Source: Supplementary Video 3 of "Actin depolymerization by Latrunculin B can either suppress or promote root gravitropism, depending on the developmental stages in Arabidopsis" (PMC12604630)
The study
The authors treat newly germinated (1.5-day-old) and mature (5-day-old) primary roots of Arabidopsis thaliana seedlings with Latrunculin B, a drug that depolymerises actin filaments, reorient the roots relative to gravity, and compare bending, plastid position in the root cap and cell elongation with untreated roots.

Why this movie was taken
It is the untreated control, filmed in cells of the root elongation zone to look at the vacuoles; a companion movie shows Latrunculin B-treated cells. The file label "Col" probably means control or the Col-0 background. The paper does not say which green fluorescent marker, root age or root orientation was used for this movie, so what the green signal labels is unsure. Single panel, fluorescence (green on black), 40 frames; the printed clock runs from 0 to 267.579 s, about 6.9 s per frame if evenly spaced. Scale bar 10 µm.

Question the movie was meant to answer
How do the vacuoles in elongation-zone cells behave over a few minutes when actin has not been disrupted by the drug?

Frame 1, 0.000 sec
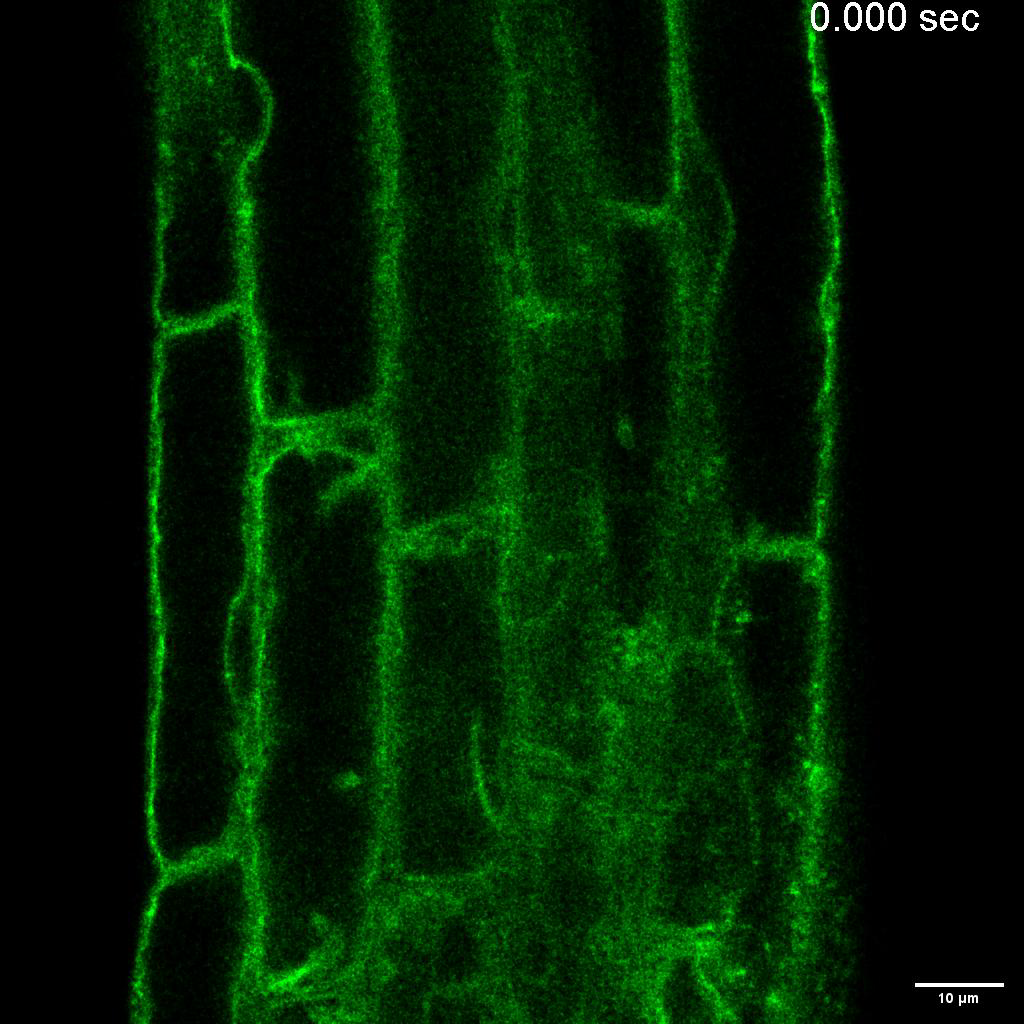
These are elongation-zone cells of an Arabidopsis root, stacked in files (counted here from the flank with a complete, thin outermost cell) and separated by side and end walls. Cells here lengthen many-fold, mostly by filling with vacuole: the tonoplast encloses water and solutes, turgor presses on a yielding wall, and little new cytoplasm is needed. In other plant cells, actin filaments and myosin drive streaming, hold transvacuolar strands open and help reshape the vacuole. This untreated control shows how much the vacuole moves with actin intact, as a baseline for Latrunculin B.

The cells are already highly vacuolated. Large unlabelled lumens, most likely central vacuoles, fill most of each cell and press the labelled layer into a thin rim along the walls. Along parts of the wall between the second and third files this rim resolves into two lines just over 1 µm apart, one per cell, so the label follows each cell's own tonoplast or thin cytoplasm rather than the wall; along most other shared walls the two layers merge. In places the layer leaves the wall: it bows inward along some side walls, around contents several times brighter than the vacuole lumens, probably a nucleus or other organelle, and it thickens or folds at several end walls. A slim curved strand or sheet and a small isolated body lie within lumens, probably transvacuolar strands or tonoplast folds cut by the optical section. One frame cannot show whether any of these are moving.

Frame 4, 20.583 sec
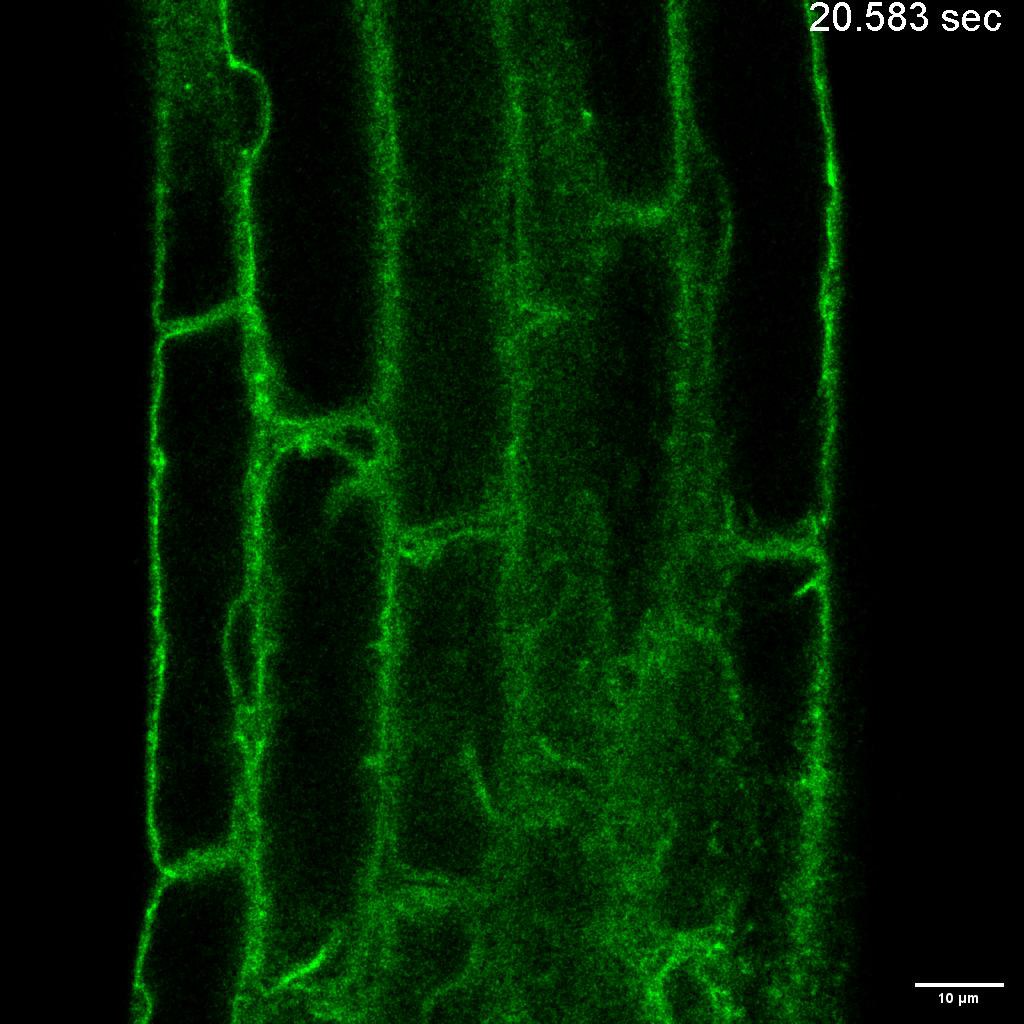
The cells are rearranging the interior of their vacuoles within seconds while the walls and wall-hugging rim hold still, so this motion isn't growth: at typical root rates, 20 s of elongation would add only about a tenth of a micrometre per cell. In the second file, the small body in the lumen moves about 2–3 µm to the side wall by 14 s and stays there as a nub. That would fit a transvacuolar strand, cut across, drifting into the cortical cytoplasm. At the end wall above it, the fold opens wider around a small lumen already present at the start. In the outermost cell on the opposite flank, bright bodies near the inner side wall give way to a short rod in mid-lumen at 7 s, then to a thin strand and by 21 s a spur on the outer side wall. They are probably one strand swept across the vacuole in about 15 s, though the section cannot prove it.

The inward bows along side walls persist, as expected around a nucleus or other bulky organelle. Actin–myosin traction probably drives these shifts, but strands crossing the thin optical section could look similar.

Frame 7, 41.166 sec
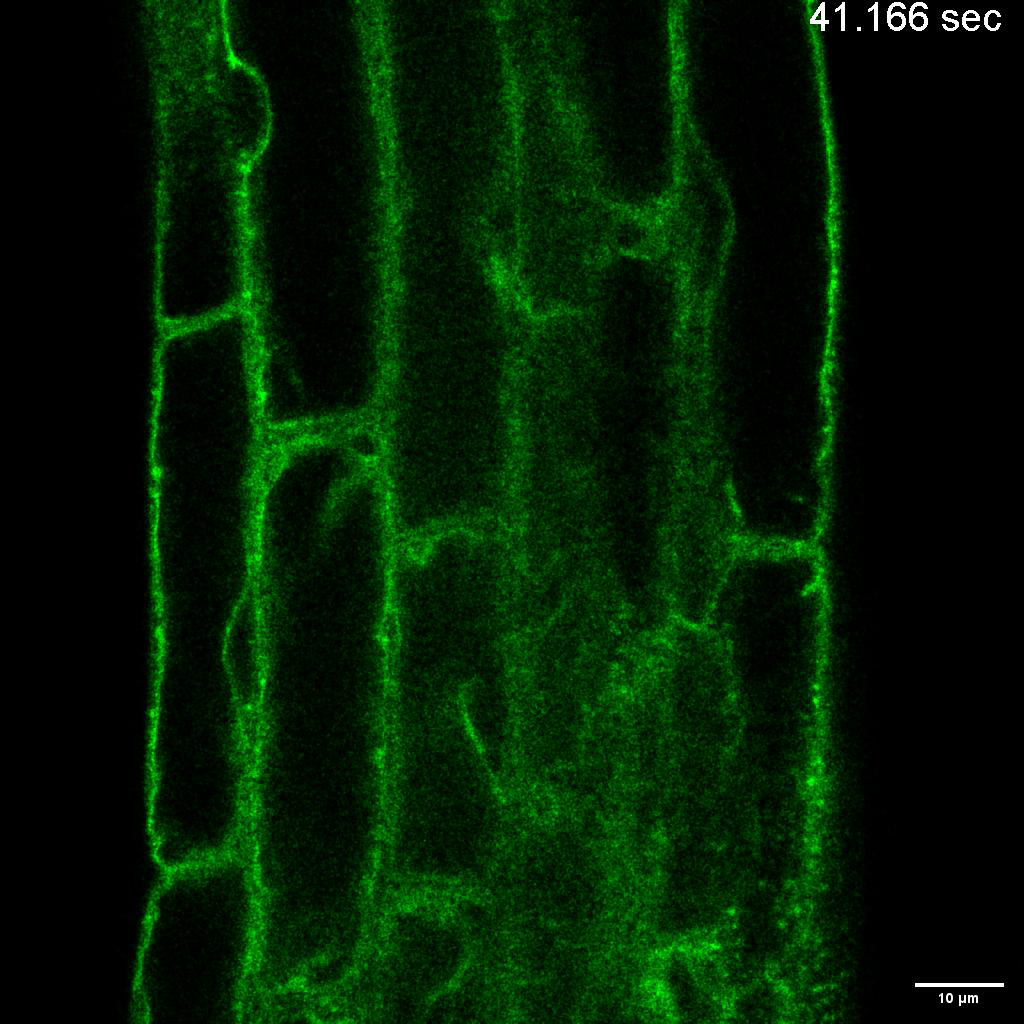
The vacuoles keep remodelling, and here the membrane folds and strands shift at a steady pace. In the third file, the slim strand or fold within the lumen extends its free-looking end about 7 µm toward the nearer folded end wall in 20 s, at roughly 0.3–0.4 µm/s. That is slow beside the several µm/s of fast streaming in other Arabidopsis cells, but would fit a strand slowly dragged or reshaped by actin–myosin; a sheet tilting through the optical section could also look like this.

In the second file, the thick patch beneath the end wall slides about 4 µm into the corner and spreads into a smooth fillet, while the enclosed lumen beside it shrinks. The side-wall nub flattens, supporting its merger with the cortical layer. Elsewhere the reverse occurs: in the fourth file the layer at an end wall splits around a new small lumen.

The side-wall bows stay put, so remodelling is local, concentrated at cell ends and strands.

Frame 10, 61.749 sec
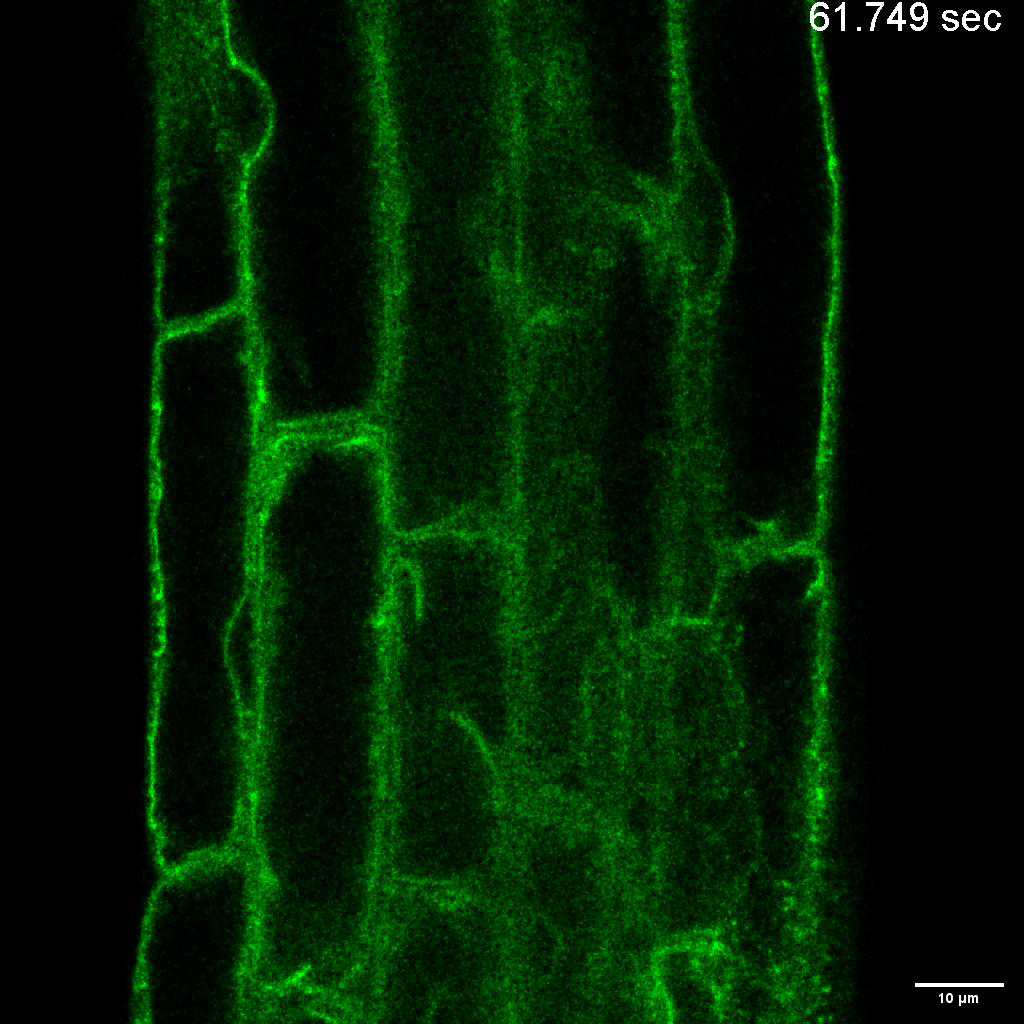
The vacuole's internal membranes keep reshaping, and the folds prove transient and reversible. In the third file, the small lumen tucked under the end wall opens up: its border lets go on one side, becomes a spur by 55 s, then a hook arching from the side wall into the main lumen. The hook's tip moves about 5–6 µm, most of it after 48 s. Either a tonoplast fold unfurled or a small compartment joined the central vacuole. Strands cannot end in sap, so the free-looking tip probably continues above or below the optical section.

The slim strand deeper in that cell reverses: its tip draws back about 3 µm, then swings sideways as the strand bends, so the earlier "steady" extension was only a phase. In the second file, the remaining enclosed lumen vanishes and the layer flattens against the end wall; the fourth file's new lumen also closes.

Walls and side-wall bows hold. These reversals fit shifting local pulls, plausibly from actin–myosin, though this control alone cannot establish that.

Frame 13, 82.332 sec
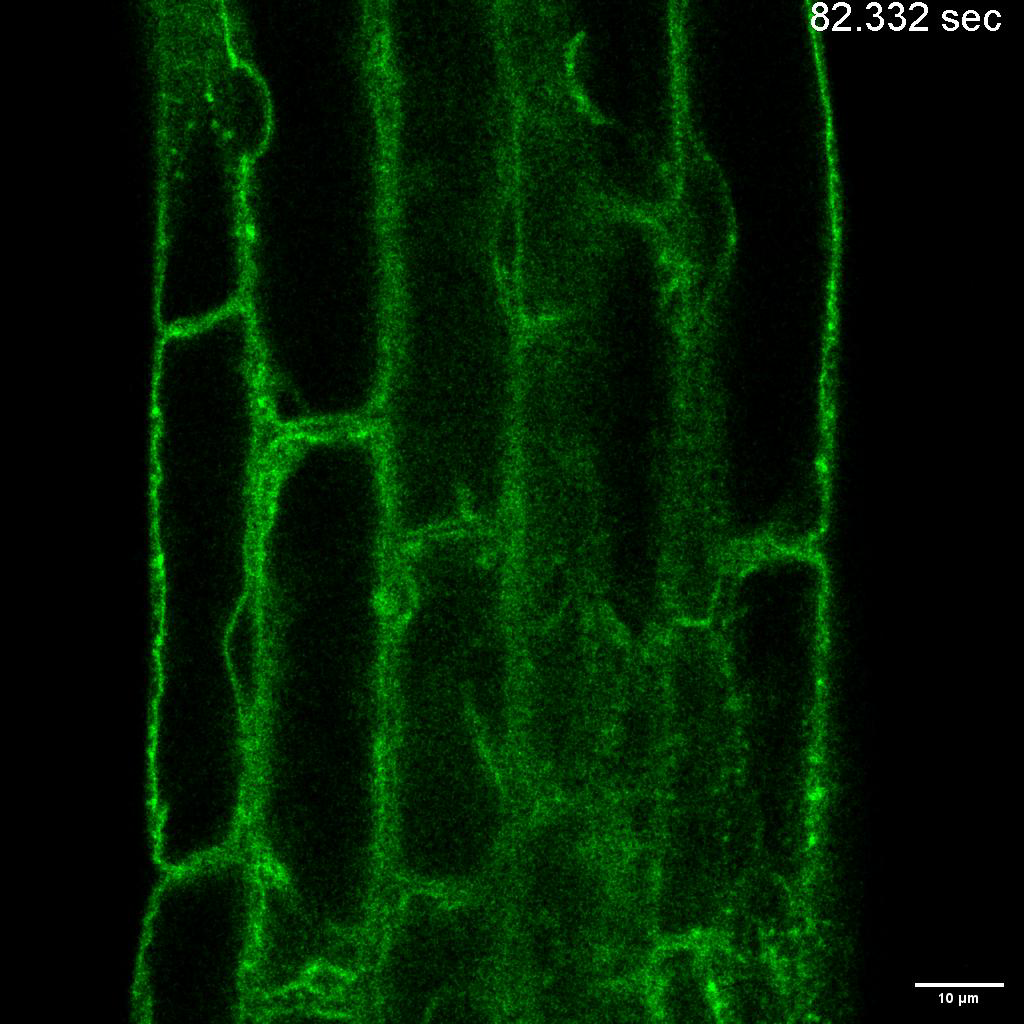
The vacuole keeps folding and refolding its boundary, now building enclosed pockets where it had opened them. In the third file, the hook straightens along the side wall, then its tip slides past a bright patch there and curls in; by 82 s it closes into a loop about 5–6 µm long. Reclosing so soon favours a flexible tonoplast fold over a compartment permanently joining the central vacuole, and the pocket may still connect out of plane. The slim strand below straightens, swings toward the far side wall and fades, probably tilting out of the section.

In the fourth file's upper cell, a curved strand about 10 µm long comes into view by 75 s, more likely swinging into plane than forming anew. At the outermost cell's end wall, the lower spur merges smoothly into the layer.

Remodelling isn't confined to cell ends and strands, as I suggested: a narrow lens also opens along the third–fourth file boundary. The older bows and the walls hold, consistent with local forces, possibly actomyosin, rather than growth.

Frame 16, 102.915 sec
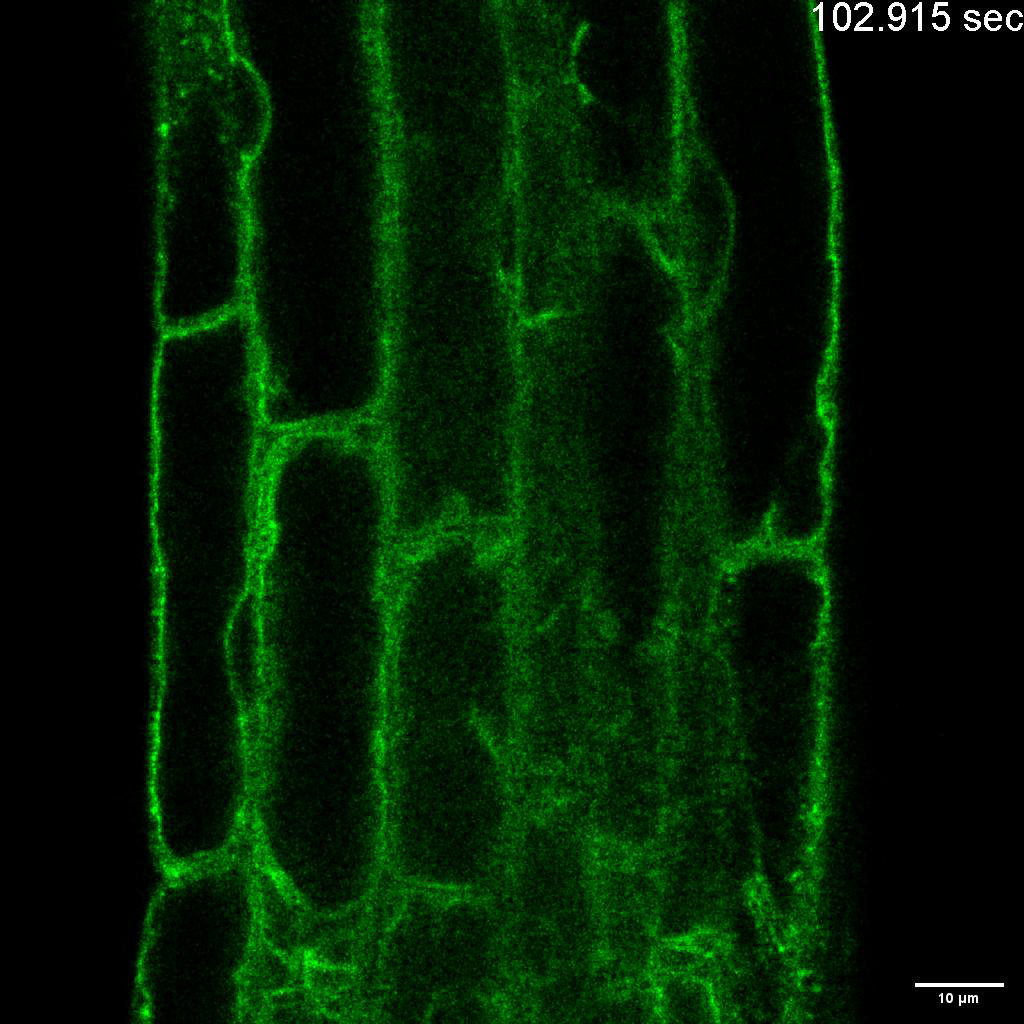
The vacuole is now smoothing out pockets it had just made in some cells and walling off a new one in another, so the folding runs both ways within about 20 s. In the third file, the loop has shrunk by 89 s and lies flat along the side wall by 96 s, leaving a smooth curve beneath the end wall. The small loop above the second file's end wall also closes, and the lens on the third–fourth file boundary narrows. Such quick collapse suits flexible tonoplast being pulled in and let go, though tilting sheets could mimic it.

At the lower end of the second file's cell the reverse happens: a thick spur on the first-file side extends from 82 s, and by 103 s a continuous curved layer spans the cell, shutting a pocket about 6 µm deep off from the main lumen in this plane. In tobacco cells, sheets that seem to divide the vacuole have gaps and leave it one compartment (PMC1190192), so this pocket may still connect out of plane.

The slim strand did not leave the section, as I suggested: it sharpens at 89 s, then its visible length shrinks from about 8 to 6 µm. In the outermost cell of the opposite flank, the speckled lower region clears and the lumen widens, probably because cytoplasm shifts aside. Above that cell's end wall, a new spur rises about 4 µm into the neighbouring vacuole. Walls hold, so traction on membranes, possibly actomyosin, remains likelier than growth.

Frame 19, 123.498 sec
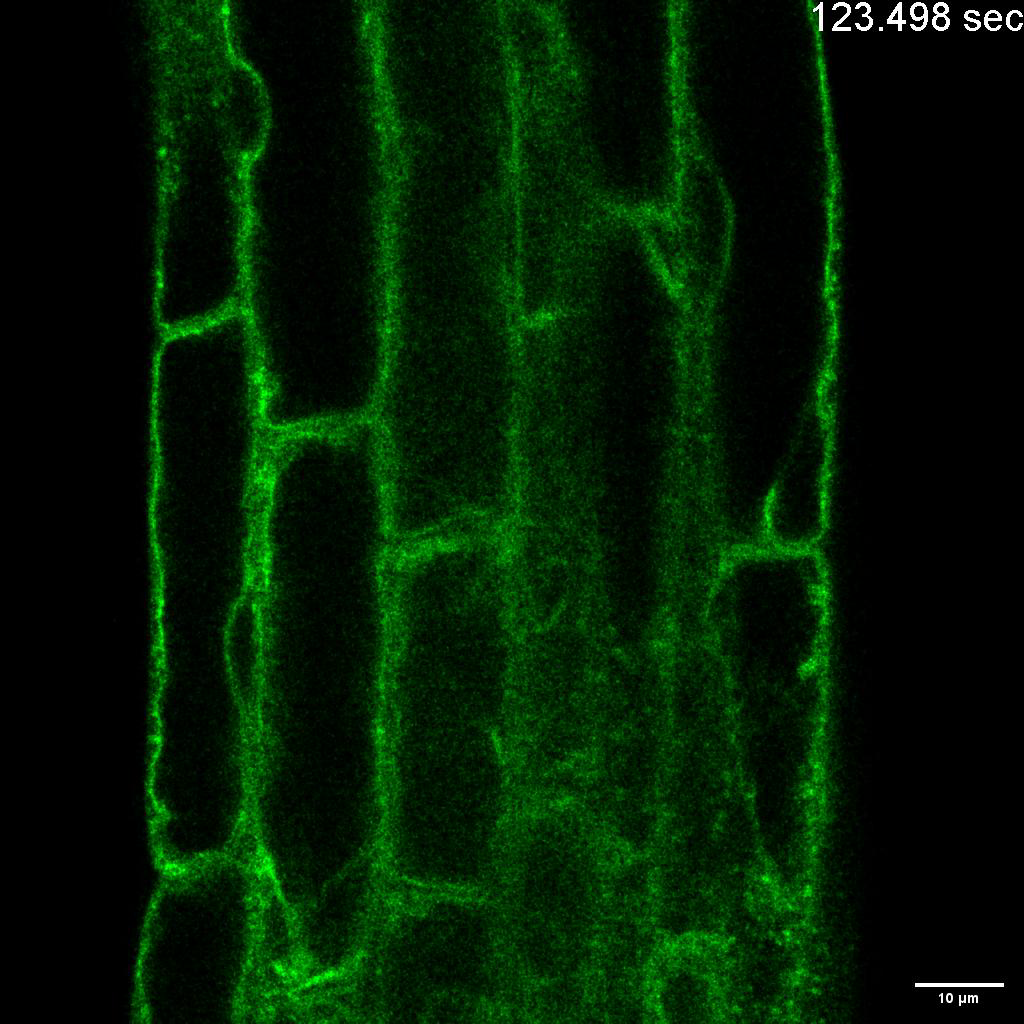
The vacuoles are opening one end pocket while partitioning off another, so the remodelling keeps going in both directions at once. In the second file, the curved layer that closed the lower end of the lumen gives way by about 110 s. Its two sides then hang as separate strands, and the lumen reaches some 6–7 µm further, to a bright layer below. Unfurling of a tonoplast fold fits best, though fusion with a small compartment or a sheet tilting out of section could look similar.

In the outermost cell on the opposite flank, the spur I called new now meets a thin strand from the outer side wall, cutting off the cell's corner. It was therefore probably the visible end of a longer strand or sheet, as expected if strands don't end in sap.

The third file's slim strand shortens further and swings against its side wall, and the fourth file's curved strand shrinks from view. Walls and older bows hold, so this still isn't growth; actomyosin traction remains plausible but untested here.

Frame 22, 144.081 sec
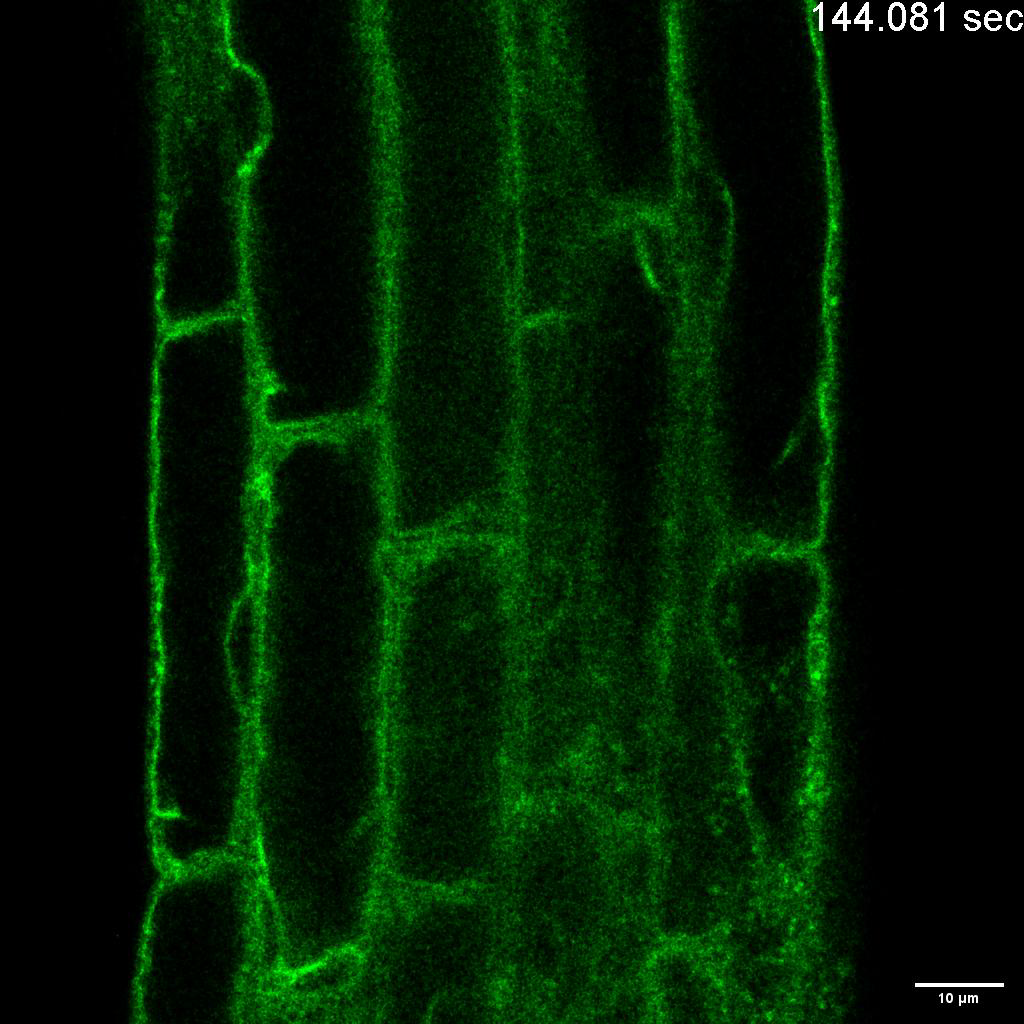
The vacuoles are dismantling partitions in one cell while granular cytoplasm returns across another. In the outermost cell on the opposite flank, the strand closing off its lower corner holds until 130 s, then lets go of the end wall by 137 s. Its visible tip draws back a further 5 µm or so toward the outer wall by 144 s, roughly 0.7 µm/s, faster than the slim strand's earlier extension. Such recoil would fit release of a membrane under tension, though a sheet swinging out of section remains possible. In the fourth file, a fold below the upper end wall likewise loses contact with the side wall.

Below the first partition, speckled material crosses the previously clear lumen by 137 s and persists. Small organelles in a cytoplasmic bridge are likely; a grazing cut through cortical cytoplasm is the alternative.

In the second file, the right-hand strand shortens to a stub while a small pocket forms in the layer below. The third file's slim strand disappears at its side wall. Walls hold.

